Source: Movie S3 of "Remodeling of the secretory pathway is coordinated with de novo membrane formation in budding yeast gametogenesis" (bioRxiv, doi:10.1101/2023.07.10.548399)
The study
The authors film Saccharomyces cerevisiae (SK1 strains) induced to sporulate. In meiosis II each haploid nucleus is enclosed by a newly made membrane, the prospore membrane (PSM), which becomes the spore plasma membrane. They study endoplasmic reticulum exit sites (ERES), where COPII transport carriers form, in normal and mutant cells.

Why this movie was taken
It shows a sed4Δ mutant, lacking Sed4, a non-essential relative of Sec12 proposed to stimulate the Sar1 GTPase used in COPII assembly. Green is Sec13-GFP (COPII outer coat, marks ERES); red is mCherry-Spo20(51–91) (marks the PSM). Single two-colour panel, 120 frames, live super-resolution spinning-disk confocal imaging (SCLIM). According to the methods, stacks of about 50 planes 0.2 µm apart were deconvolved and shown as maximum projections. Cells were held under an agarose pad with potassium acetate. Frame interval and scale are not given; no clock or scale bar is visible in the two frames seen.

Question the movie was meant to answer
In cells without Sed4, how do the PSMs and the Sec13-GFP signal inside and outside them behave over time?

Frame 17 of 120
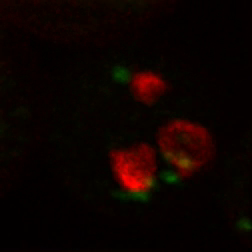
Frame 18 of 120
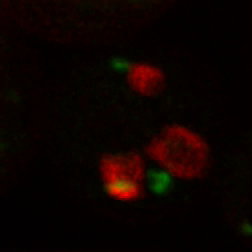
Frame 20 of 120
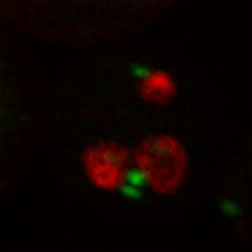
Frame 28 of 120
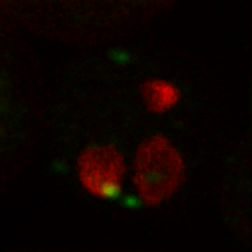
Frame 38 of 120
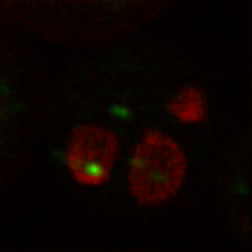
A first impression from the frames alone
The persistent outside Sec13 body could include discarded nuclear pore material, not only COPII. Seen: at frames 17-20 Sec13 gathers into a larger lobed body between the two large PSMs, condenses, and a strong site then hugs PSM surfaces to the end without lasting entry. Known: Sec13 is also a subunit of the nuclear pore Y-complex, and in yeast meiosis II many nucleoporins are left outside the forming spores in a nuclear-envelope-bound compartment beside the PSMs. Inference: part of the excluded signal, and even weak haze inside PSMs, might be the pore pool, so counting all Sec13 as exit sites could misjudge inside versus outside supply. The background treats Sec13 only as an exit-site marker. No nuclear rim is evident early, so COPII remains the likelier main source.

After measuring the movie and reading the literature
Outside Sec13 body may be merged exit sites
In one filmed spore-forming yeast cell lacking Sed4, a bright Sec13 body outside the forming spores looks like existing Sec13 spots coming together; bright outside bodies also appear late in the one gip1-mutant cell but not in the one wild-type cell, which argues against discarded nuclear pores as its main source, though its composition was not tested.

The tests that would settle this, a COPII-only marker and a Y-complex marker on the late body, cannot be run on these movies. What follows concerns one cell per genotype.

Sec13 has two jobs: it coats COPII carriers at ER exit sites, and it is a nuclear pore subunit. In wild-type yeast meiosis II, core pore proteins including Nup84 and Nup120 are left outside the new spores (PMC6711709). The first reader asked whether the bright Sec13 body outside the prospore membranes (PSMs) could be partly that remnant.

The body is real. At frame 18 it is lobed, with two peaks, between the larger PSMs. Its signal, 20,942, is near that of its presumed precursors in frames 16 and 17 (19,616 and 18,045), but spot signals fluctuate by more than this difference, so an added pool of about a fifth could hide. Foci halve from 10.2 to 5.0 by frames 18-24 while mean total signal stays at 46-48k and peaks brighten. The later fall to 2.4 foci comes with signal loss, down to 27k, and says nothing about merging. Two spots also touch and re-separate in frames 20-30. The strong body lies within the left PSM's projected outline in frames 28-59, so 'no lasting entry' is unproven.

The useful control is wild type. The pore remnant should last hours there, yet outside Sec13 is 2-6% in 7 of 7 sampled frames from 25 to 43, rising to 11-20% with small spots at frames 46-49. In the gip1-delta cell, 75-100% stays outside in 17 of 17 sampled frames, and foci brighten. So the persistent bright body is in 2 of 2 mutant cells and 0 of 1 wild-type cell. The source's Sec13-GFP planes show no visible nuclear rim. This argues against pores as main source; it does not exclude a minor share. Outside foci are not specific to failed regeneration: spo71, spo73 and vps13 mutants show them too.

The paper shows outside foci and fewer meiotic sites, but plots only the inside fraction. It cites pore exclusion without linking it to Sec13. One loose end: gip1-delta horseshoe cells mostly lack Sec16 foci although Sec13 foci remain, so some late bodies might be Sec16-poor deposits; the authors say no membrane-less bodies form.

Judgement: observation partly confirmed; pore interpretation not supported (about 4% as main source); COPII-pool Sec13 about 80%.

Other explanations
(a) Discarded nuclear pores as main source (about 4%). For: Sec13 is a Y-complex subunit (established knowledge); Nup84 and Nup120 are left outside spores in wild type and the compartment is often fragmented (PMC6711709). Against: the remnant lasts hours in wild type, yet outside Sec13 is 2-6% in 7 of 7 sampled wild-type frames 25-43 (1 cell); the body comes from compact mobile spots; no nuclear rim visible by eye in the source's Sec13-GFP planes. Caveat: no pore marker shows that the method could see such a pool, and wild-type outside signal returns to 11-20% at frames 46-49.
(b) Minor pore share, above 10% of the outside signal (about 20%). Not excluded: noise in spot signal is larger than that share.
(c) Sec16-poor COPII deposit or blocked exit-site/ERGIC cluster (about 20%; a form of the COPII explanation). For: Fig 6E-F and bright Grh1 dots outside PSMs in gip1-delta (Fig 5D). Against: authors state no membrane-less bodies form and sites remain active.
(d) Overlap in projection, not fusion, at frames 18-26 (about 25%): peaks re-separate at frames 21-23 and 27-28. Later high brightness with fewer spots argues against overlap alone.
(e) Saturation, splice or drift (about 2%): none seen in sampled frames.

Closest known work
Nearest opened: PMC6711709 (King 2019): core nucleoporins including Nup84 and Nup120 are sequestered outside wild-type gametes and vanish after hours. Same: signal left outside PSMs. Different: Sec13 not found in passages read. Also opened: PMC10184828 (keyword): sed4-delta disperses Sec16 in vegetative cells; PMC7529410 (keyword): ESCRT-III and pore sequestration, Sec13 not found. Not opened: PMC9754704 and PMC11858755 (abstract: Sec13 shared by COPII, pore and SEA/GATOR). The source preprint already reports fewer sites and shows outside foci. Left as new: only a time course of the outside body gathering and persisting in one sed4-delta cell.

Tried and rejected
Signal conservation as proof of merging: consistent but too noisy (total 35k-58k in frames 15-17). My first wording, fourfold fewer foci at constant signal, was wrong: constancy holds only for the first twofold drop. 'Outside body goes with failed regeneration' withdrawn: other PSM mutants with sites inside also show outside foci (Fig 4A). Otsu PSM masks failed before PSMs form, rows discarded. Haze test inconclusive at 3 grey levels without a pore-marker positive control. Searches for Sec13 at the yeast nuclear rim, copy number and exit-site fusion gave no direct hit. Absolute brightness not compared between movies.

